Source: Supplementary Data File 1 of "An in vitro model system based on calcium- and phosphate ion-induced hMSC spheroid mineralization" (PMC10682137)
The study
The authors culture bone marrow-derived human mesenchymal stromal cells (hMSCs) in arrays of microwells, without any added matrix, and test how added calcium, phosphate and dexamethasone affect bone-related gene expression and mineral deposition, compared with flat monolayer culture.

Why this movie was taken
It is part of the basic description of the culture platform and covers the initial period in the microwells. The round compartments are microwells thermoformed in thin polycarbonate film, coated with Pluronic F-108 so that cells do not attach to the plastic; the small granular objects inside are the seeded hMSCs. The images are greyscale and look like transmitted light (bright-field), with no fluorescent marker. It is a single field showing several neighbouring wells. No added ions or drug are mentioned for this movie. Frame interval and total duration are not given, and no clock or scale bar is visible in the frames supplied; each microwell is about 500 µm across and 300 µm deep.

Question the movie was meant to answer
How do the hMSCs behave and arrange themselves in the low-binding microwells in the initial period after seeding?

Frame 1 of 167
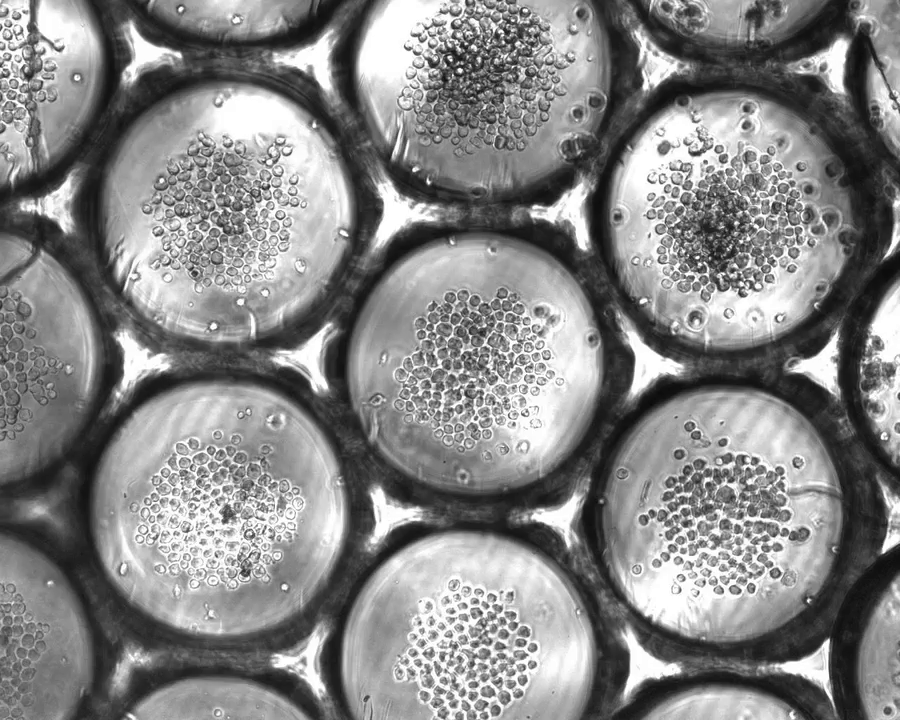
Human mesenchymal stromal cells are adherent, contractile cells that normally spread on a surface through integrins and pull on it with actomyosin. Here Pluronic on the polycarbonate denies them that foothold, so the main partners left to grip are other cells and whatever matrix they secrete or adsorb from the medium. In other low-attachment cultures, epithelial lines first aggregate loosely and then compact, using E-cadherin and actin for both steps (PMC6361217), while human MSCs in spheroids lower integrin-based adhesion and raise cadherin-based contact (PMC5431137). Fibroblasts lose N-cadherin when trypsinised and need time to restore it (PMC7787963), so a delay before firm adhesion would not be surprising here. The movie tests whether, and how, the cells make this transition in each well without added matrix.

At this point the cells appear freshly settled and not yet organised into a tissue. Nearly every cell is round, about 20 µm across judged against the 500 µm well, with its own distinct outline and no obvious protrusions, as expected after detachment from culture plastic. Gravity and the concave floor have probably gathered them into a central disc, mostly about one layer thick, with gaps between many neighbours. Some wells have darker, crowded centres where cells probably lie on top of one another; this could be simple piling or the beginning of adhesion, and one frame cannot separate them. A few out-of-focus cells lie higher on the walls, outside the main group.

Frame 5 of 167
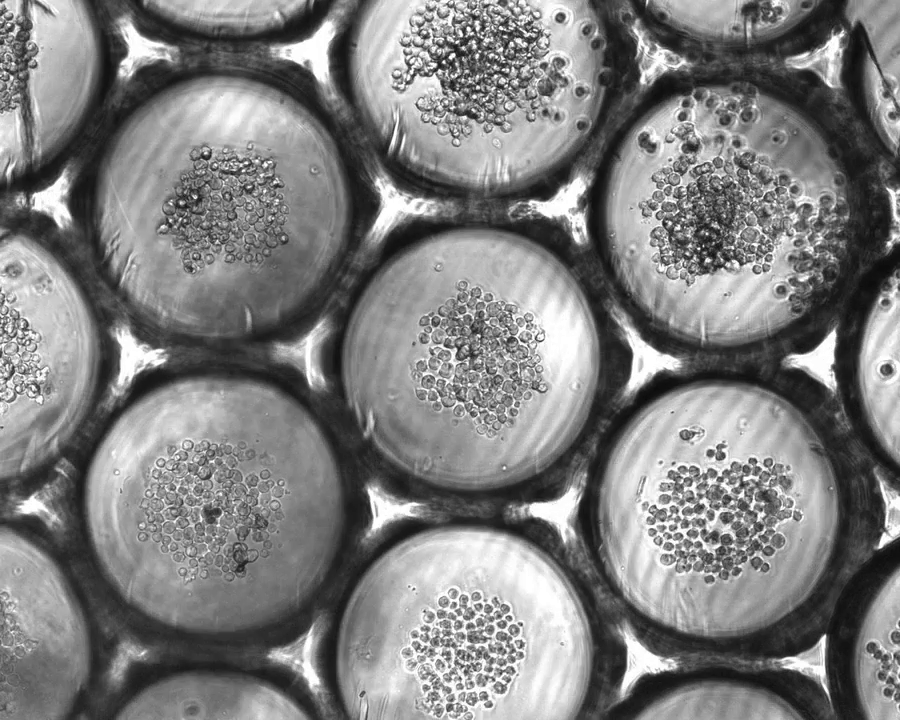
The cells are drawing together into smaller, more crowded groups, but are not yet a compact tissue. In the central well and the two wells to its left, the groups cover less floor than before, and neighbours now overlap where gaps used to separate them, so the disc is probably piling up in places. The cells remain round with separate outlines, which argues against strong actomyosin compaction so far. More likely, they are sliding down the slippery, concave floor while early integrin- or cadherin-based contacts begin to hold those that meet; a focus change may exaggerate the overlap.

The wells are not in step. In the lower right well the group narrows little, and a small gap opens near its middle, as might happen if cells cling to neighbours locally and rearrange unevenly. The upper right well gains many out-of-focus cells along its wall, probably late arrivals settling from the medium or off the rim, so seeding is not fully finished.

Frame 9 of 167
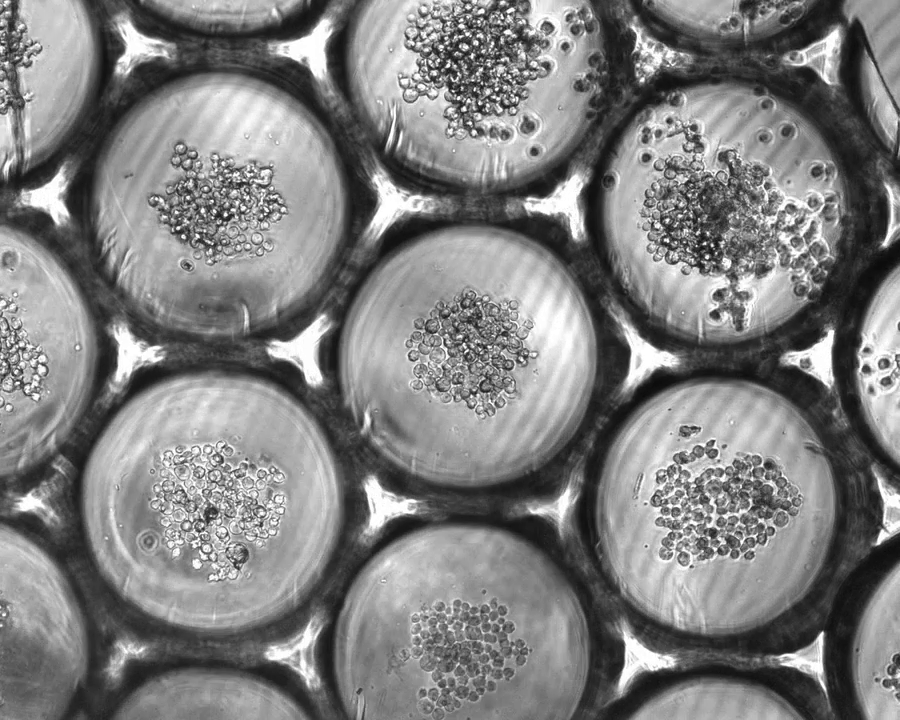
The cells now seem to be sticking to one another, in patches rather than evenly across each well. Loose spheres sliding down a concave floor should settle into a rounded disc. Instead, the upper left group has grown a ragged outline with a projecting lobe, and the lower left cells gather into clumps separated by clear gaps. This shifts the balance from sliding, which I favoured earlier, toward local adhesion, probably through integrin-bound matrix and cadherins. In the lower right well, the small central gap has been lost as neighbours rearrange and touch.

In the upper right well, many of the cells high on the wall have moved inward, and some now join the main mass as strings and small clusters, so late arrivals are being incorporated. Most cells still have round, separate outlines, so whole-group actomyosin compaction is not yet evident. One dark clump in the lower left well has become rounder, possibly an early local compaction, though dying cells or debris could look similar.

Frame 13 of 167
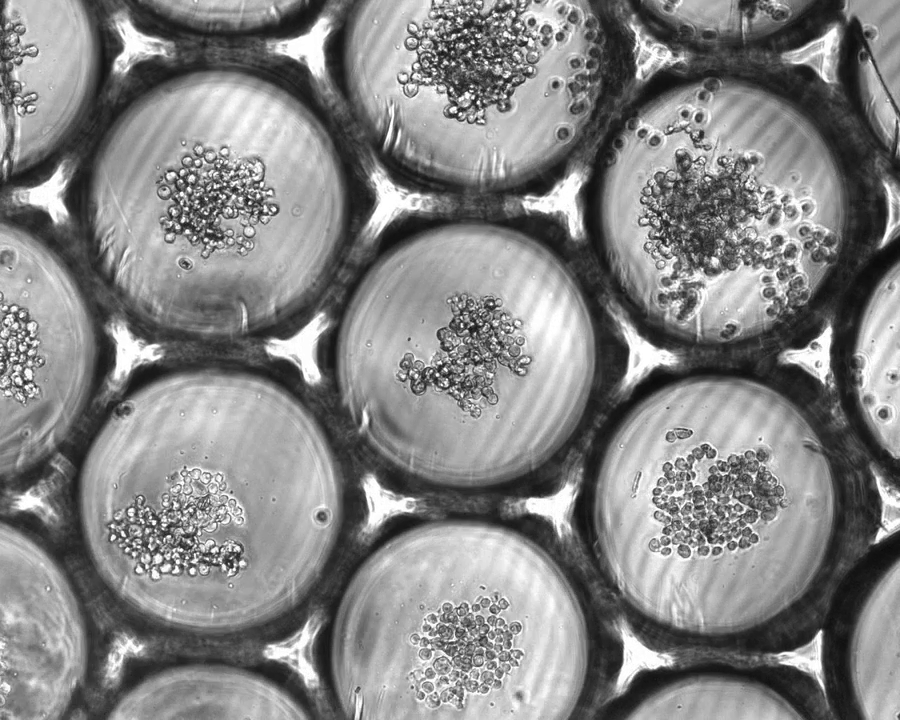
Cell-cell adhesion now seems strong enough for neighbours to move as connected groups. In the central well, the nearly round disc has become a branched cluster: cells crowd into a thicker core and arms, leaving bare floor between them. Notches also open in the upper left and lower left groups. Settling alone should fill such gaps, so the cells are probably pulling on adhesive contacts, with actomyosin drawing in the better-linked patches while weaker links part.

The lower left group has shifted off-centre and become C-shaped, which suggests it moves as a linked mass; medium flow could have pushed it. Its dark clump still shows separate cells, so my suggestion of local compaction there was premature.

In the upper right well, more outlying cells have joined chains and clusters beside the main mass. The lower right and lower central groups lag, remaining mostly flat. Nearly all cells are still round, so no well has yet formed a smooth spheroid.

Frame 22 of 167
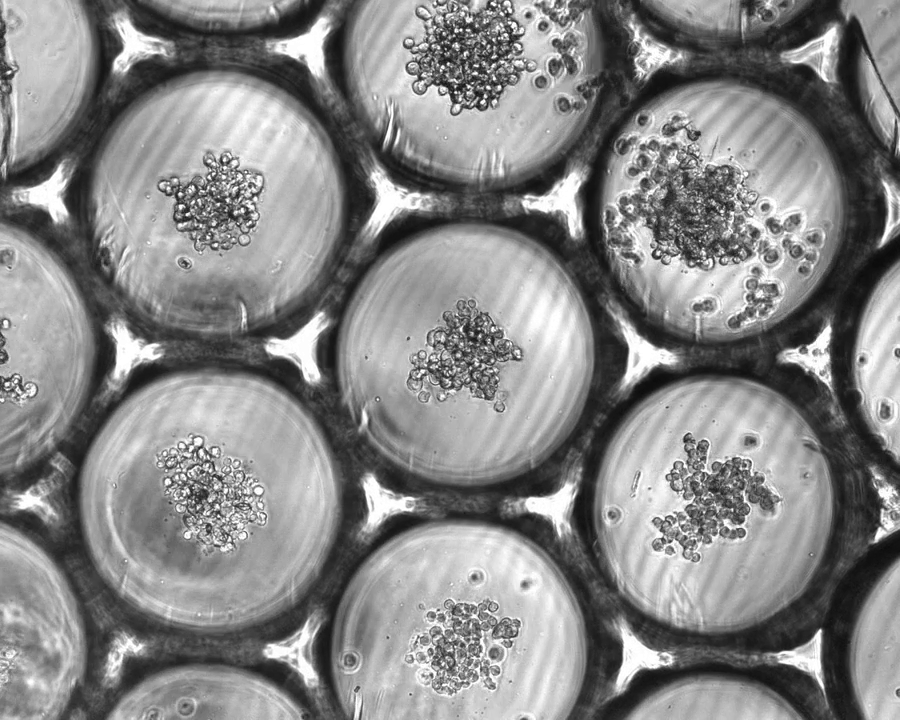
The cells are now pulling their branched networks inward, consistent with adhesion giving way to early compaction. In the central well, the side arm has drawn back and the cluster is a denser, roughly triangular mass. The upper left group has closed its notch and covers less floor. Actomyosin tension across cadherin or integrin-matrix contacts probably drives this, helped by gravity and some cells climbing over others.

The lower right group, earlier a lagging flat sheet, gathers into a ragged, lobed cluster, much as the central group did before it. A separate pair of cells there has joined the tip of one lobe, so the group also recruits by contact.

The lower left group has lost its C shape and returned toward the centre, so its earlier displacement was probably passive. In the upper right well, satellite clumps shift around the main mass, perhaps carried by flow or rotation, and many remain separate. Individual cells are still round at the edges; no group is yet a smooth spheroid.

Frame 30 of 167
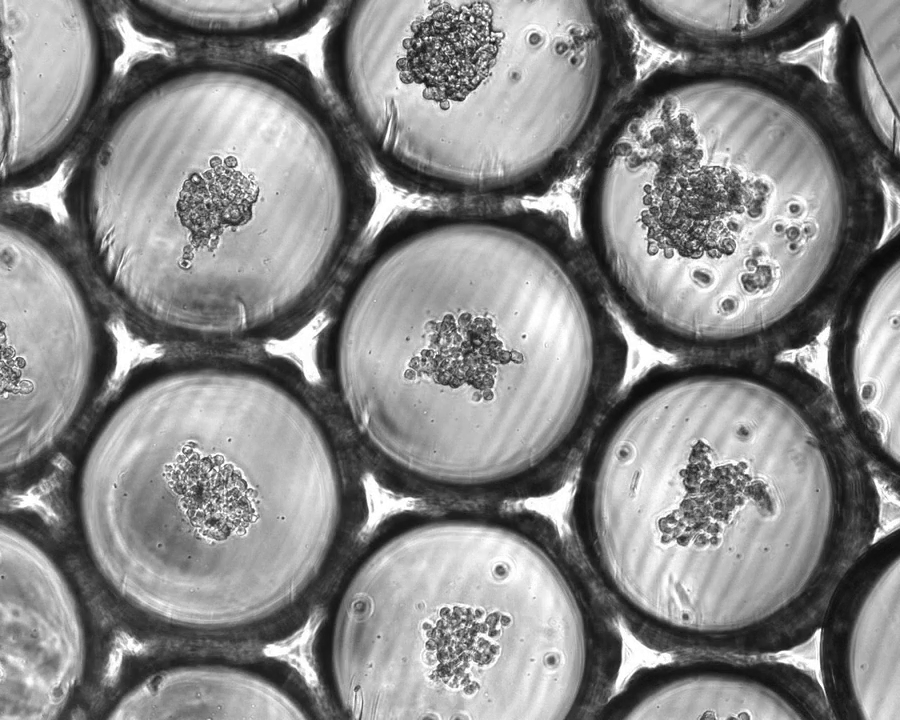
The cells are beginning true compaction: in the upper left well they press together so closely that outlines blur and stretches of the group's edge turn smooth. Loosely touching spheres would keep a bumpy outline, so spreading adhesive contacts, probably cadherin-based, and actomyosin tension along the outer surface are likely at work. A narrow tail of cells from this group now reaches a small refractile object that has stayed in one place since it appeared, so it is probably stuck to the floor and may be a dead cell or debris. The tail could be an active extension or cells left trailing as the rest draw in.

The lower right lobes are also consolidating, with a smoother margin in places, while the lower left and upper central groups draw in their loose edge cells. The central group changes less and stays lobed, so compaction remains out of step between wells.

In the upper right well, scattered cells along one wall have gathered into a large clump joined to the main mass, and a nearby chain has rounded up. Assembly therefore proceeds in steps, with small aggregates forming and then merging.

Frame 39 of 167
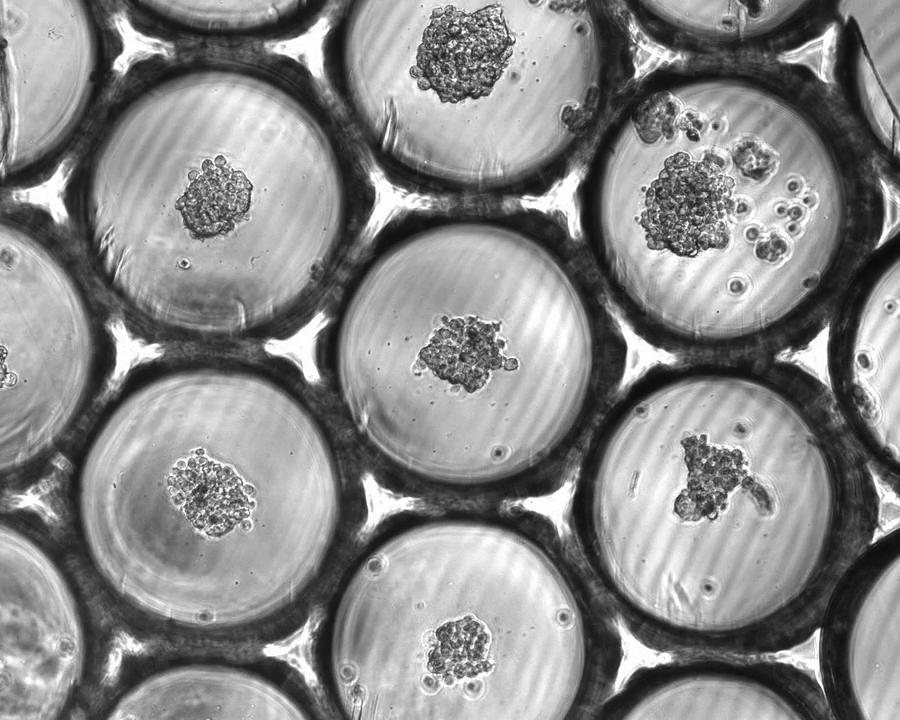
The groups are now contracting faster than they recruit, and weak links between them are failing. In the lower central well, a loose net of cells closes its gaps into a small, dense cluster, with most of the shrinkage coming early in the interval. The central and lower right groups also draw in their arms, and one end of the latter becomes smoothly rounded. Actomyosin tension across strengthening cell contacts probably drives this, as sliding alone would not pull in linked arms so quickly.

In the upper right well, the large clump by the wall thins at its bridge, separates and rounds up, and a second lobe on the main mass's flank also comes away as a round satellite. The main mass becomes a tidier disc; each part seems to pull inward more strongly than its bridge can hold. My account of a merger there was premature: the contact was weak or partly overlap at different depths. The upper left tail also draws back, leaving the small fixed object behind, so the tail made no lasting attachment.

The lower left group still lags, and bumpy edges elsewhere show that compaction is incomplete.

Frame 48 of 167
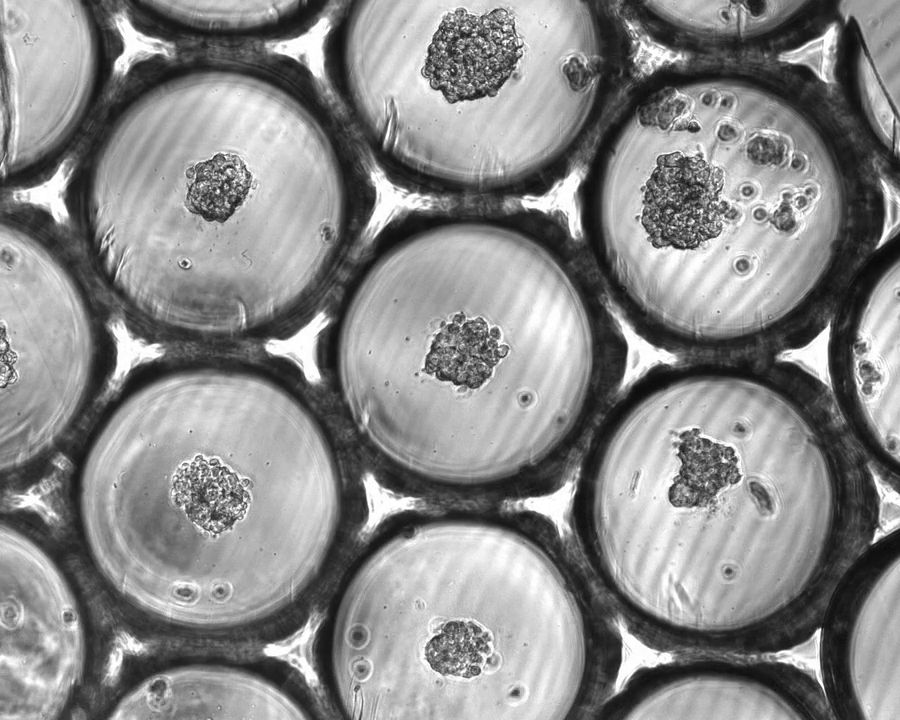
Compaction is now removing loose edges in most wells and turning ragged clusters into rounder microtissues. In the upper left group, the knob of round cells on its margin sinks into the mass, leaving a small body with a nearly continuous border; the whole body also creeps about one cell diameter toward the wall, so it is not firmly held in place. The central group draws in its side cells, the lower central group becomes smoother, and even the lagging lower left group tightens, although its cells still look distinct. Cells probably enlarge their adhesive contacts while actomyosin tension minimises the free surface.

The same tension seems to outpull weak links: the lower right group loses its bridge to the elongated clump beside it, then draws further away. That clump came from the group's own flank, so this is loss of existing members. The pair that joined earlier lies on a different lobe and has stayed in the main body.

The two larger masses, upper central and upper right, change least, perhaps because more cells must rearrange. Most upper right satellites still stay separate, suggesting the main mass cannot reach beyond direct contacts.

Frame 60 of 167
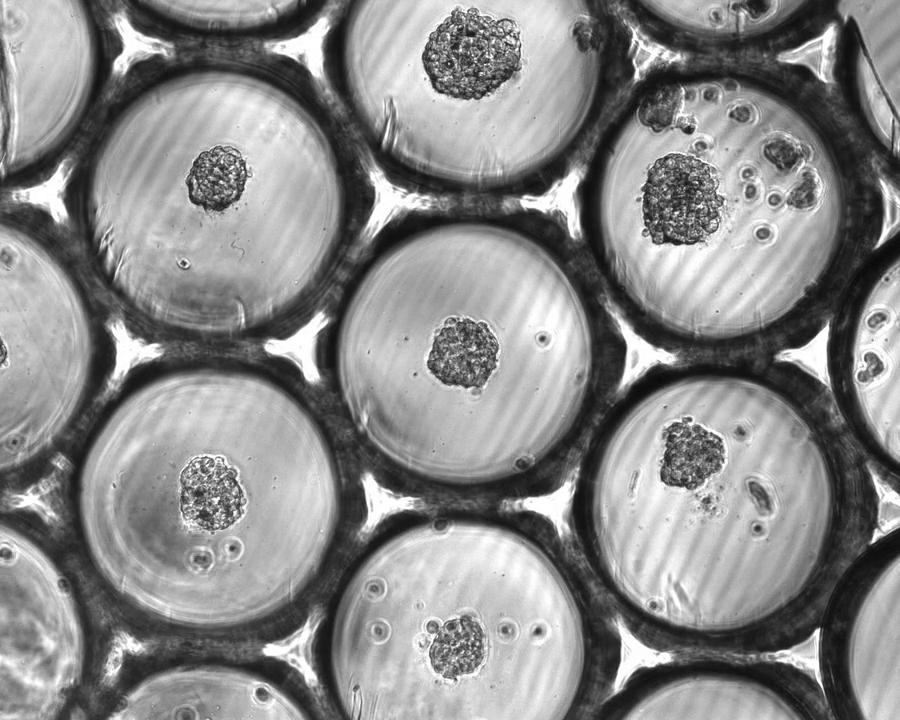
The cells are moving from gathering to rounding: most groups behave like small cohesive tissues that minimise their free surface. The central group takes in its protruding edge cells early in the interval, and the upper left group becomes a smooth oval. In the lower right well, the notched, lobed mass fills into a compact, rounder body, leaving small fragments behind, perhaps debris, shed particles or dying cells. Cortical actomyosin tension and widening cell contacts probably drive this rearrangement. The large upper central mass now rounds up too, so size may slow compaction but does not prevent it.

Recruitment continues locally. In the upper right well, the main mass draws in its side projection, while a small satellite and neighbouring round cells fuse into one clump, which then nears another. These satellites build their own aggregates more readily than they join the main mass.

Passing close is not enough to be recruited. A loose, out-of-focus cell that came from the wall side slides along the flank of the lower central group and continues beyond it. It keeps a steady course, and loose cells in the lower left and central wells drift the same way, so flow probably carries them, perhaps at a height where they never touch the group.

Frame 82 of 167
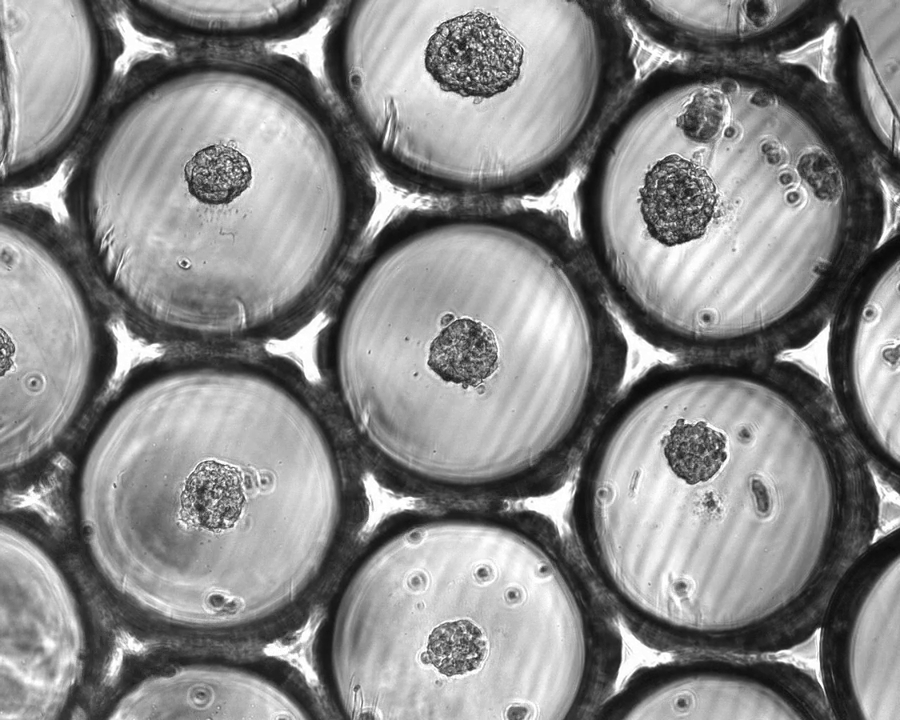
The cells have shifted from shrinking to smoothing: most groups now lose little area but shed bumps and corners. The upper left oval becomes rounder with no measurable loss of size, at about 130 µm across, while the squarish upper right mass and the notched lower central group also round up. Cells are probably exchanging neighbours under surface actomyosin tension, flowing like a viscous drop, though rotation could contribute to the shape changes, and a knob shows again at the lower central edge by the end.

In the upper right well, two neighbouring satellites touch, briefly form a notched pair, then merge into one oval, supporting the idea that small aggregates fuse when they meet. The clump on the upper wall slides along the wall and slightly inward until a small projection nearly bridges it to the main mass, but they have not fused. Satellites also recruit: in the lower right well, a drifting single cell reaches the end of the elongated clump and loses its separate outline within it.

Nearness is not always enough. In the lower left well, loose round cells drift up to the group and pass beneath or along its flank, and two still lie beside it with distinct outlines. Being out of focus, they may never have gripped it. Lone cells around the lower central group drift by and stay out, perhaps weakly adhesive, dying, or simply carried past by flow.

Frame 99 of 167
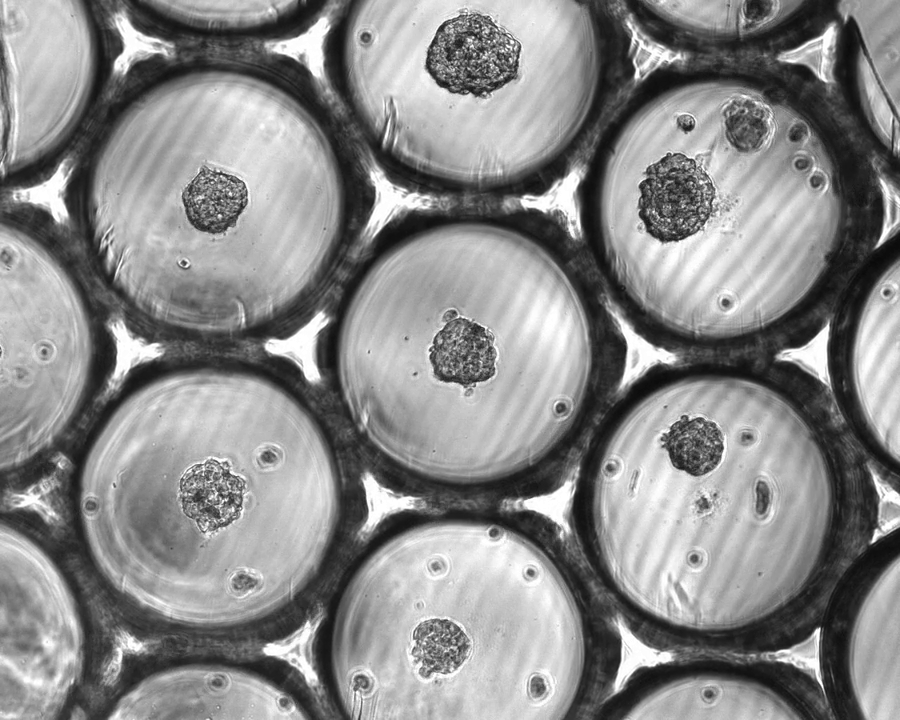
The main groups have largely finished shrinking and now behave as cohesive tissues sitting loosely on the Pluronic. The upper left spheroid keeps its size, then late in the interval shifts as a unit by about 55 µm toward the well centre. It had earlier crept the other way, and fine streaks lay on the floor beside it before the move. A slow creep followed by a jump within one sampling step suggests a weak anchor releasing, more than gradual migration, though gravity and flow could contribute. The lower central spheroid meanwhile creeps about 30 µm toward its wall, so it too is weakly held.

Recruitment stalls. In the upper right well, the wall clump moves away from the main mass and parts from a small knob, so the near-bridge I described was not a prelude to fusion. The main mass keeps a short, pale projection on that side; the dark line beyond it never moves and is probably a mark on the plastic, so no cell process is shown reaching the clump. The fused oval moves outward until the wall hides it, probably carried by flow.

In the lower left well, two loose cells leave the group's flank but draw together as a pair. The lower central group becomes lopsided again, so rounding is not one-way; rotation or incomplete edge adhesion could explain it.

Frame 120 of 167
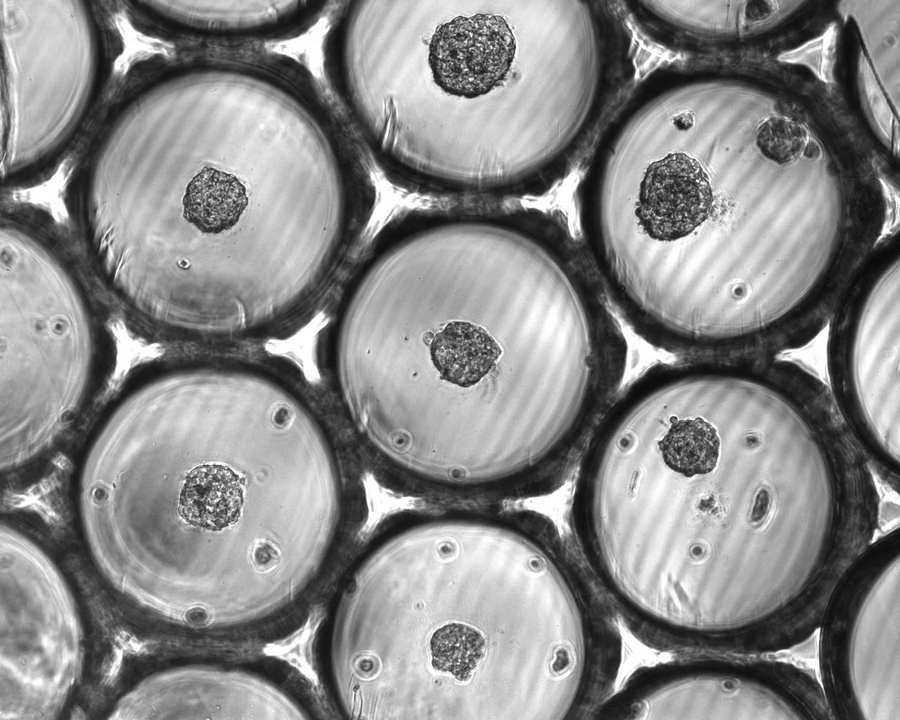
The main spheroids are still maturing at their surfaces although they shrink little: cells at the edge settle into the mass and outlines even out. The upper central and upper right masses lose many of their bumps, and the lower left group draws in its bottom projection. Widening cell contacts and cortical actomyosin tension probably continue to lower the exposed surface. The lower central group takes in its side lobe and becomes slightly smaller, but keeps a knob at its lower edge, so its integration is incomplete. It also jumps back about 40 µm toward the well centre within one sampling step, after creeping the other way. This repeats the upper left spheroid's move at a different time, so a single jolt to the whole plate is unlikely; release of weak anchors fits better.

The central spheroid appears to turn in place: its attached knob and a small bump opposite both move round the rim by about 50° in the same sense. This supports rotation as a source of shape change and suggests weak anchorage to the Pluronic.

In the upper right well, the wall clump moves farther from the main mass and reaches peripheral round cells, though overlap at different depths could mimic contact. The main mass loses its pale projection. Elsewhere, loose cells drift without joining spheroids, so recruitment remains limited.

